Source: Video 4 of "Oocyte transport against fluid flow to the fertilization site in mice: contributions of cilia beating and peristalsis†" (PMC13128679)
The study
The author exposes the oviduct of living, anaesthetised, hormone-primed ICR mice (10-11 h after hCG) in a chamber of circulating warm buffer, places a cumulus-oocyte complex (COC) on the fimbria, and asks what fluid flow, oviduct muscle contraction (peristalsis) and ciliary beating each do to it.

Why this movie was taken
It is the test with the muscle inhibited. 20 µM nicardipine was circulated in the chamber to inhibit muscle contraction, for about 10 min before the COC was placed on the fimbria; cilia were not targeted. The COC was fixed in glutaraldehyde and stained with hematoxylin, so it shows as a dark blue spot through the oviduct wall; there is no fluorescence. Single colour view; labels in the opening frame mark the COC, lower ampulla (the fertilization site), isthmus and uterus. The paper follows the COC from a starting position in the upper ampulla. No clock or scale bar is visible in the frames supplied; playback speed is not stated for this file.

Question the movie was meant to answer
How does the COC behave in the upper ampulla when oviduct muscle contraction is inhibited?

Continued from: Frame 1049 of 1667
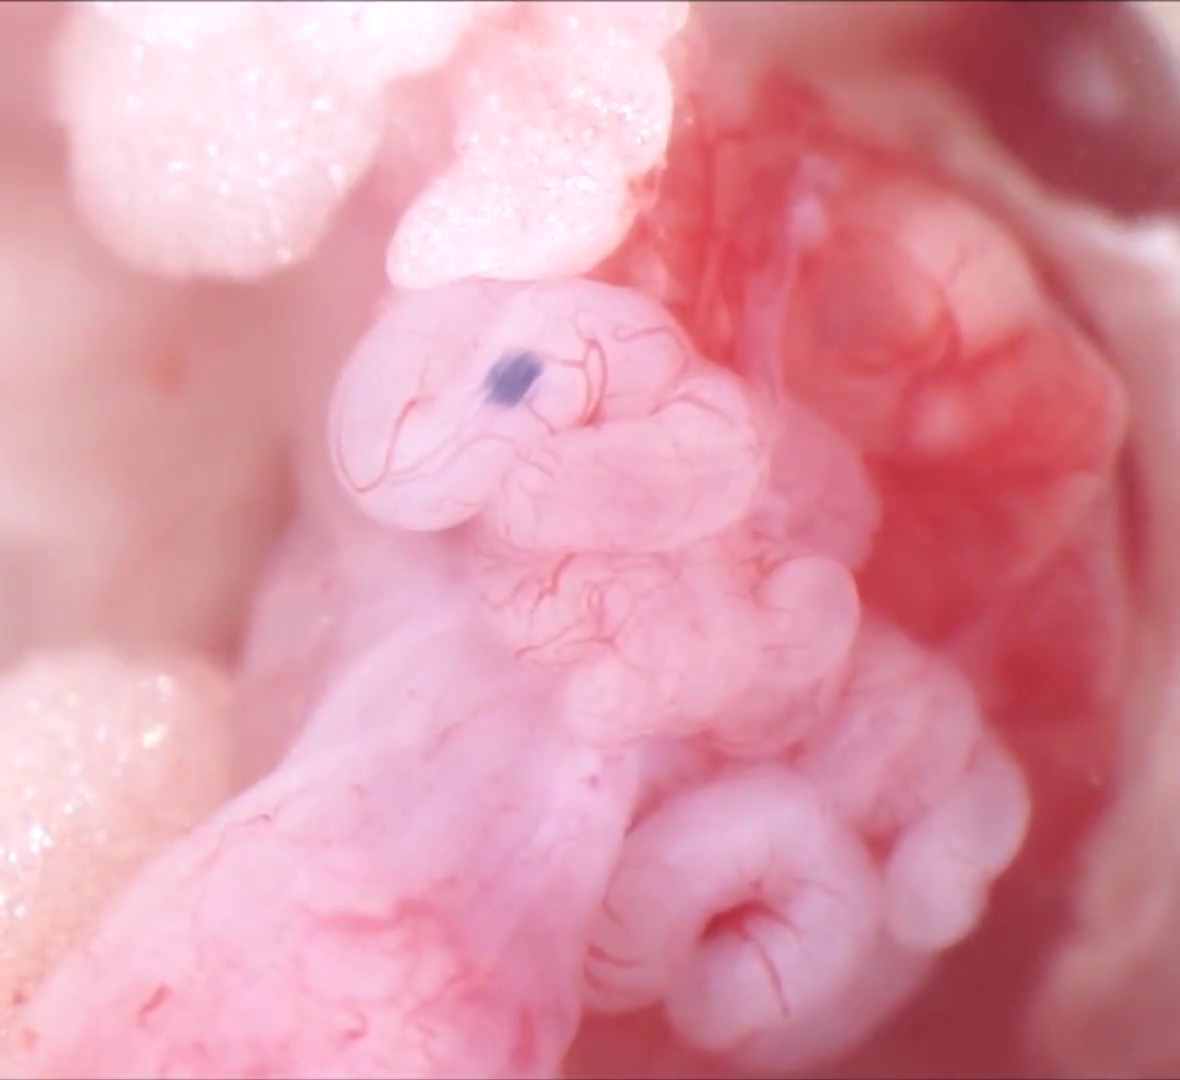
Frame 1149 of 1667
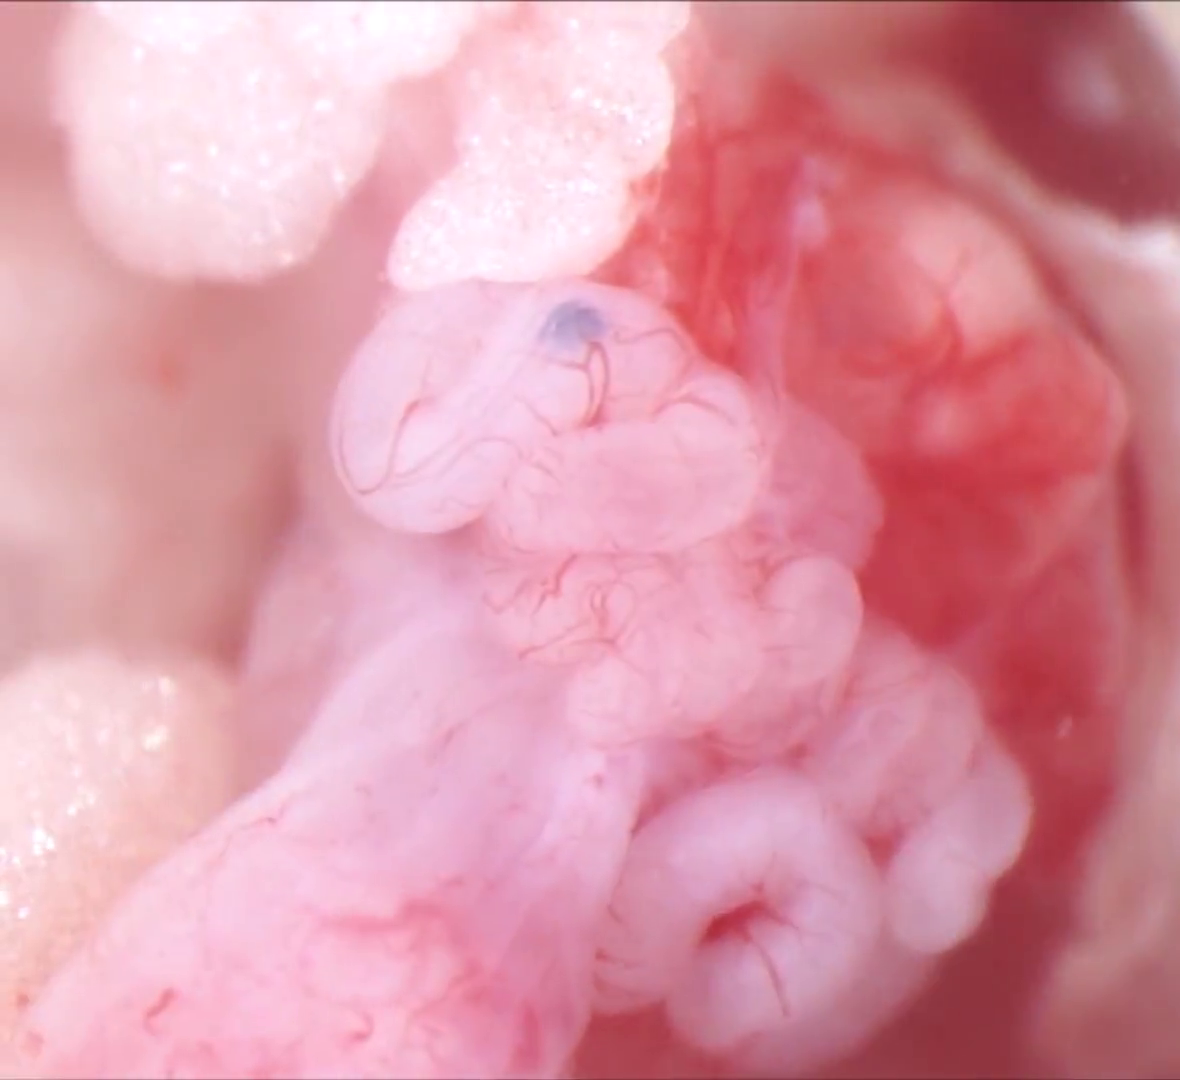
Steady transport continues through the next stretch of the upper ampulla, still without visible muscle contraction. Against the wall vessels, the COC has moved about one and a half of its own diameters and now meets the upper end of the thick curved vessel. That pace is a little below the previous one, so the faster passage beyond the bend is largely sustained.

Three breathing lurches cross this interval, and the COC gains about two thirds of its ground across them, with the loop settling back almost where it began each time. It still moves forward between them, but more slowly than before. Breathing appears to assist more here, while a continuous drive, probably ciliary traction or cilia-driven currents at the wall, keeps it going in between.

The COC has become paler, rounder and patchy even with the wall in focus. Probably it has moved deeper into the lumen or under mucosal folds that scatter light, and it may also have rolled. No constriction follows it, and the ampulla and isthmus keep their calibre, so the nicardipine block appears to persist.

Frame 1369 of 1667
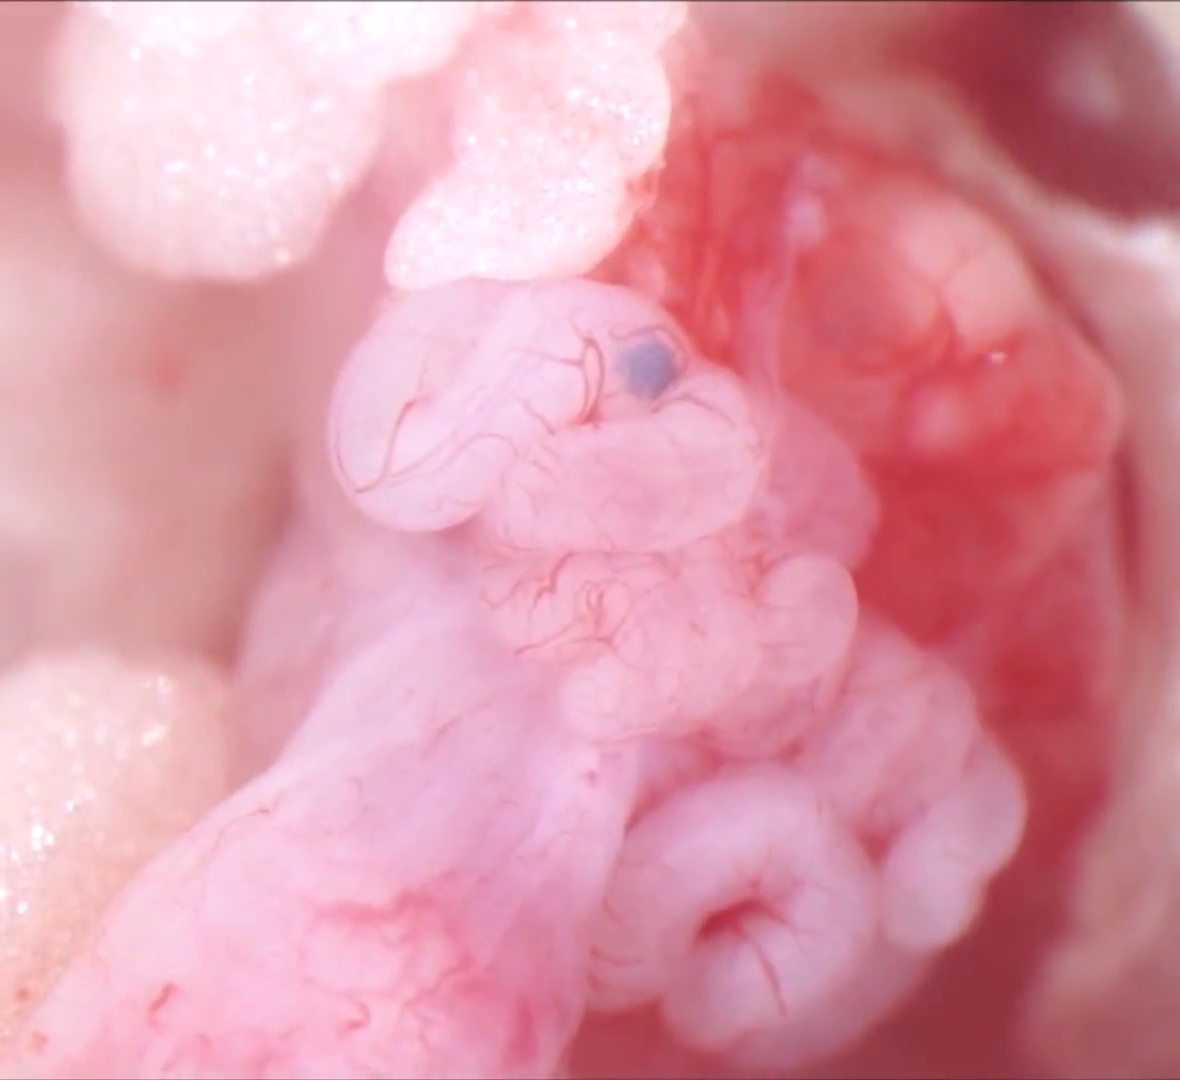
The COC has reached the far end of this ampullary stretch and has slowed sharply, still without visible muscle contraction. Since the last note it has passed the thick curved vessel and gained about two of its own diameters. Most of that came in the first half of the interval, at close to the earlier pace; after that it slowed step by step. Over the latest breathing cycle it advances only about a tenth of its diameter beneath a finer arching vessel.

It now sits where the loop appears to turn beside its neighbour. As in the first bend, folds or curvature probably raise resistance there, though a weaker ciliary drive would look the same. What little it gains late in the interval comes mostly across the breathing lurches, with almost nothing in between, as in the slow creep before the first bend. Shaking may therefore help free a COC that is held up, although the absence of any slip back implies a directed pull as well.

The COC is dark again, and it now shows its broadest outline so far, so it probably lies nearer the wall and clear of folds, or has turned a wider face. No constriction ring holds it, and the ampulla and isthmus keep their calibre, so a muscular block is unlikely.

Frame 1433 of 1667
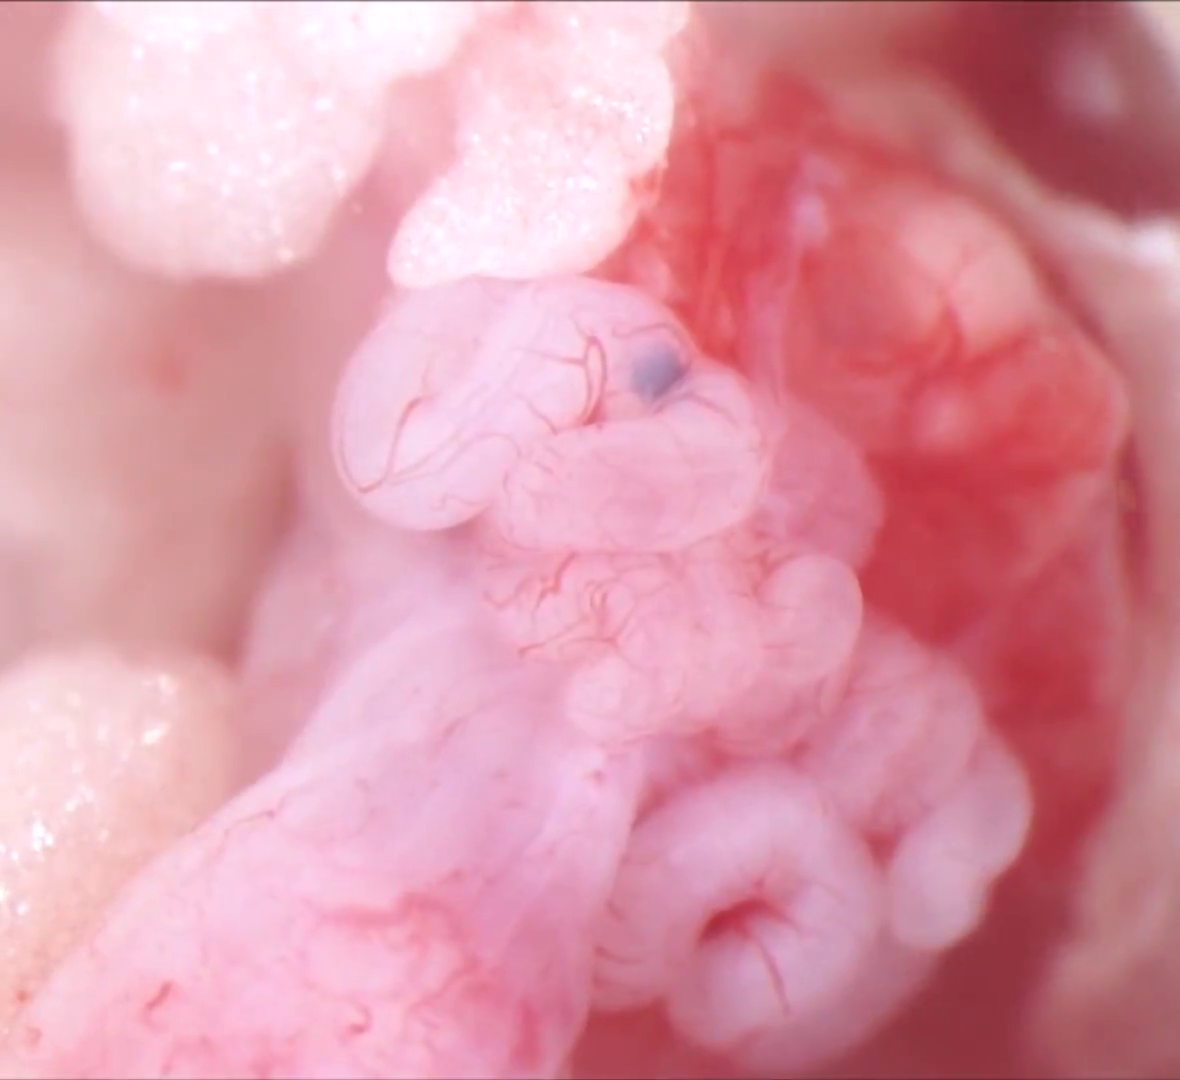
The COC is creeping slowly where the ampullary loop turns beside its neighbour, and the muscle still shows no sign of contracting. Allowing for the loop's slight shift, the COC has gained about a quarter of its diameter toward the turn, a pace as slow as in the early part of the first bend. Two breathing lurches throw the tract aside and let it settle, and most of this gain appears across them; in the quiet stretches the COC barely advances. Each breath may loosen it from whatever holds it, with the cilia then taking up the slack.

Its trailing upper part has become paler while the part facing the turn stays dark, and this persists once the wall is back in focus. The COC is probably tilting or rolling in place, or a mucosal fold now covers its rear. Either would fit cilia still pulling on cargo held up by folds or curvature, though their beating is not visible.

The ampulla and isthmus keep their calibre, so this slowdown still looks like local resistance or weaker drive, not a muscular block.

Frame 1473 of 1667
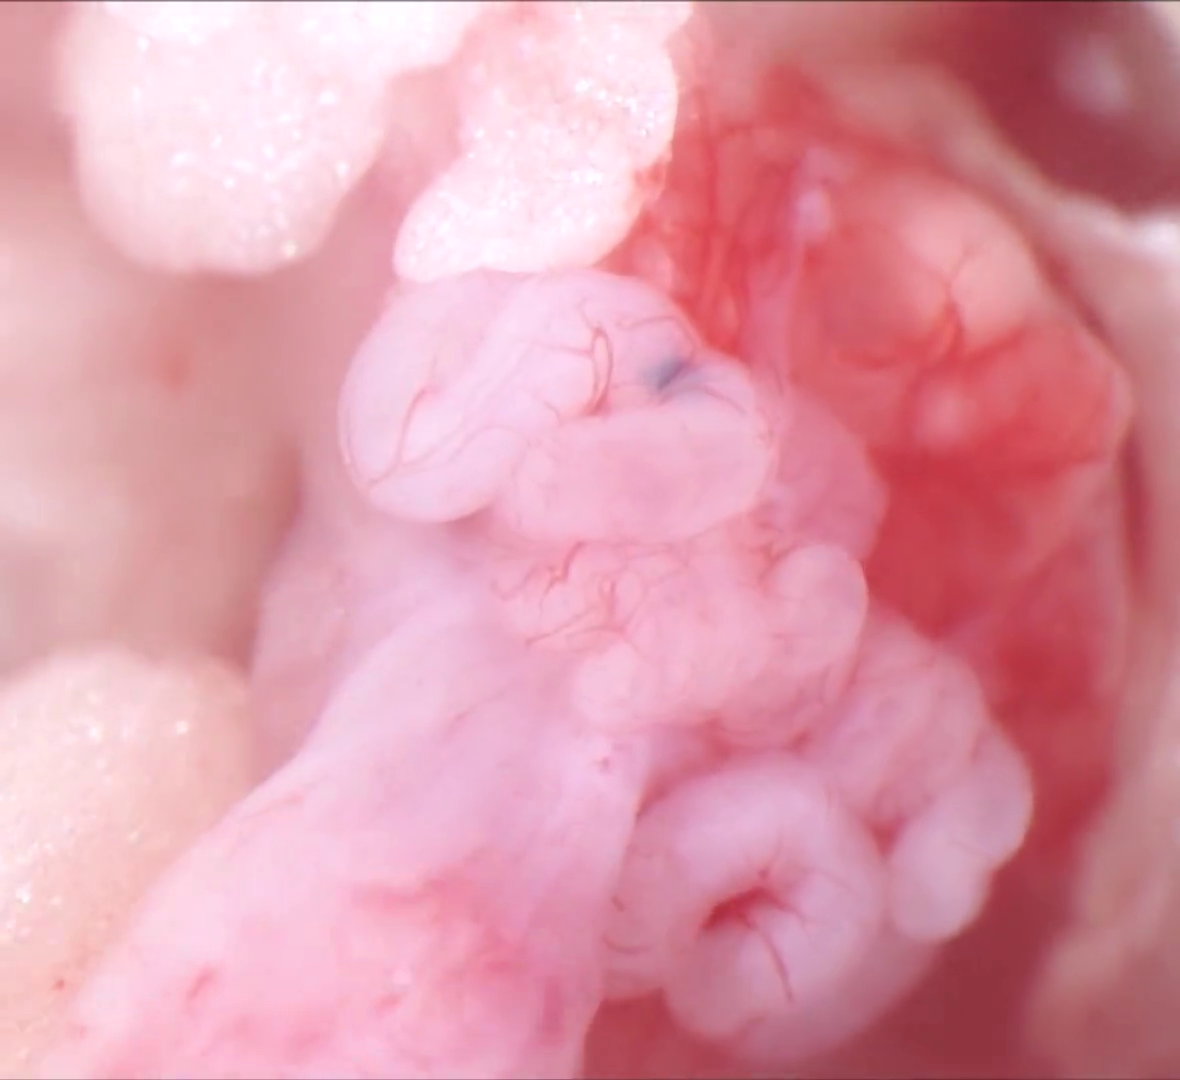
The COC speeds up out of its slow creep and enters the turn, sinking away from the visible wall with no muscle contraction behind it. Measured against the nearby vessels, its centre has shifted by about a third of its diameter toward the neighbouring loop, twice the recent pace. Its visible area, however, shrinks from a broad patch to a thin, slanted sliver, with the pale trailing side fading first.

The COC still looks broad just after the early breathing lurch, then narrows and moves on through the quiet stretch that follows. The vessels over it stay fairly sharp even as a second lurch begins to blur the uterus, so defocus alone does not explain the change. A fixed mass should not shrink, so it is probably passing deeper round the bend or under mucosal folds. Part of its travel here, and perhaps in the slow stretch before it, may be in depth, which this view hides.

Because most of this change comes while the tract is quiet, it fits a continuous ciliary drive, by traction or local currents, though rolling is also possible. The ampulla and isthmus keep their calibre, so the muscle block appears to hold.

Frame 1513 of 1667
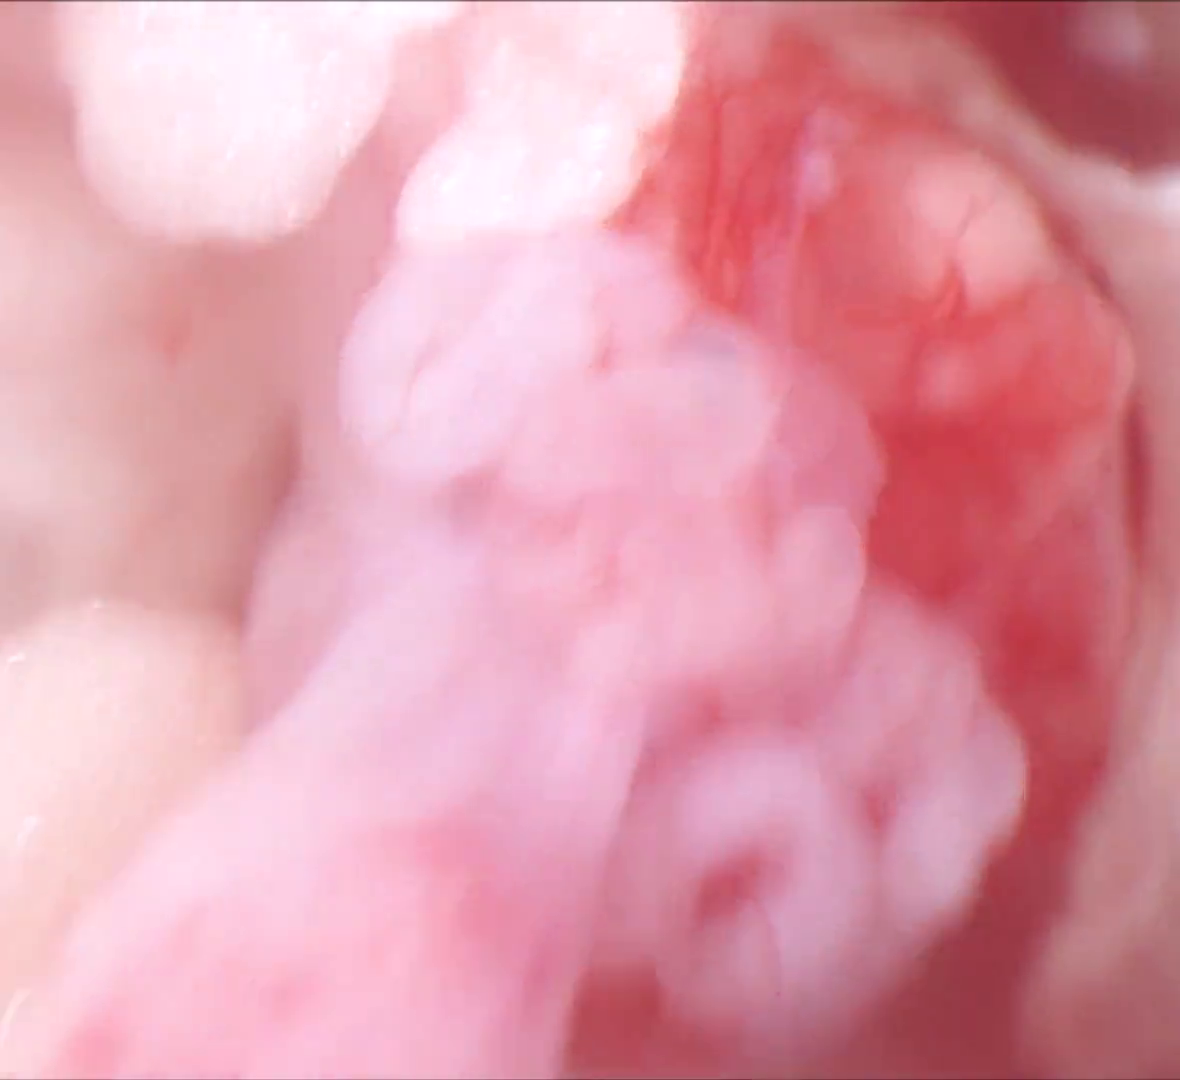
The COC is moving faster again, advancing into the turn at the end of this ampullary stretch while sinking further from view, with no muscle contraction behind it. Measured from the thick curved vessel, its visible centre has gained about half of its diameter toward the loop's end.

Part of the gain comes across a breathing lurch near the start, and more builds up in small steps while the tract is nearly still, before the strong lurch at the end. That steady progress favours a continuous drive, by ciliary traction or cilia-driven currents at the wall, with some possible help from breathing.

The dark sliver spreads into a broader, paler patch crossed by slanting streaks while the wall vessels are still sharp. The COC is therefore probably passing deeper round the bend or beneath mucosal folds, perhaps rolling as it goes. Its near disappearance at the end is partly blur from the lurch and does not show that it has left the segment.

Neither the ampulla nor the isthmus constricts, so the nicardipine block still appears to hold.

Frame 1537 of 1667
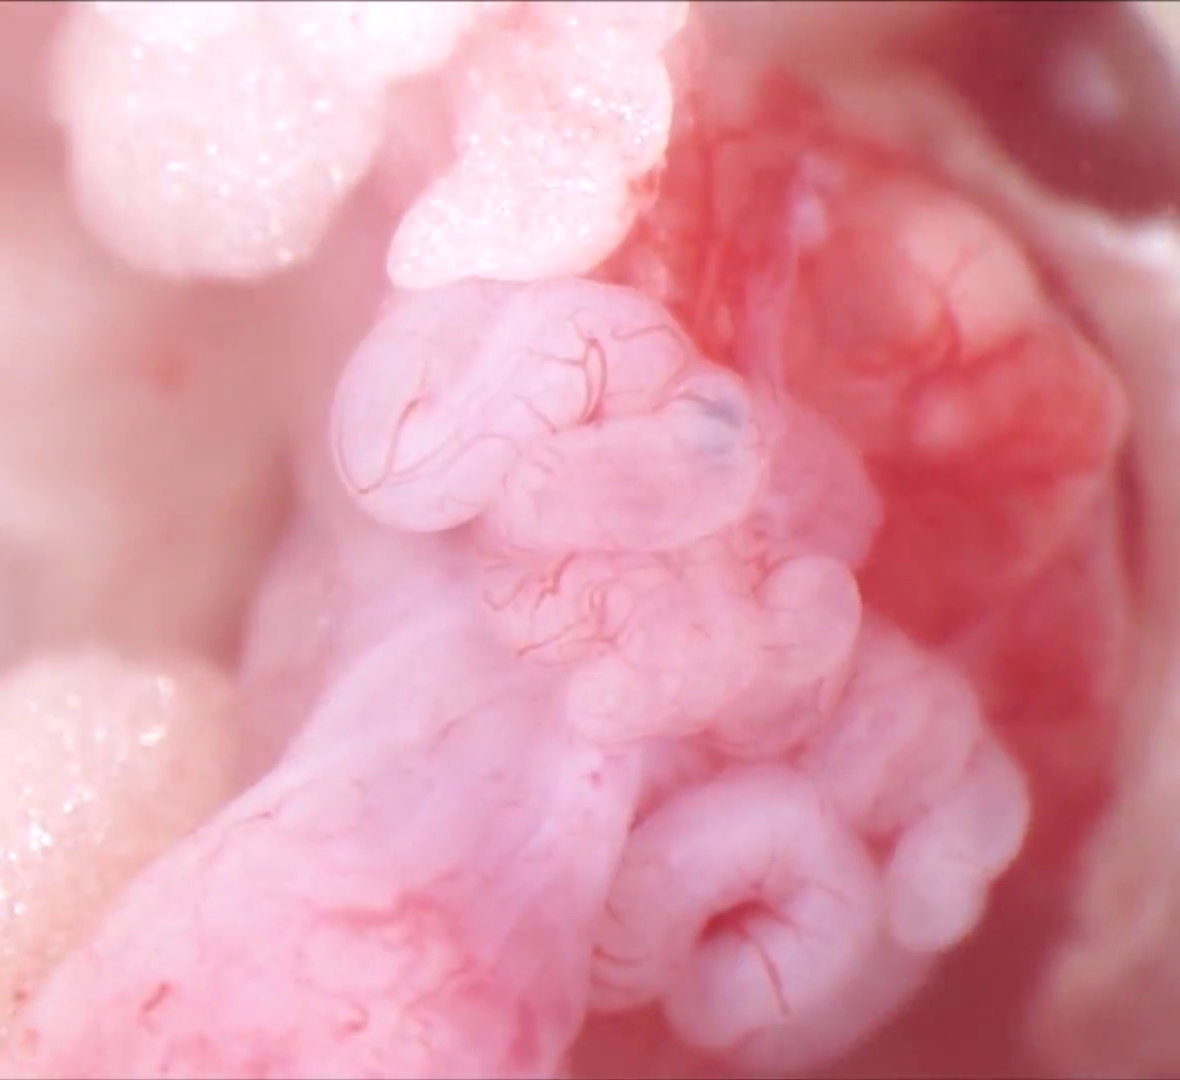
The COC is working its way round the turn at the end of this ampullary stretch, with no contraction of the wall behind it. As the tract settles early from the breathing lurch, the COC reappears at the loop's end as a dark slanted patch, which confirms that blur caused much of its near disappearance. That patch already lies about a third of a diameter further on than before the lurch.

The tract then stays nearly still, and the COC's stained area gradually extends toward the adjoining limb of the loop, by about another third of its diameter. A paler leading part emerges beyond the dark one, separated by slanting streaks. Mucosal folds probably veil a mass that is advancing, although rolling or a change in depth could expose more of it without as much net travel, so the apparent speed here is uncertain.

The change without a fresh lurch suits a continuous ciliary drive, by traction or local currents, and the lurch probably helped too. The ampulla and isthmus recover position with unchanged calibre, so the muscle still appears inhibited.

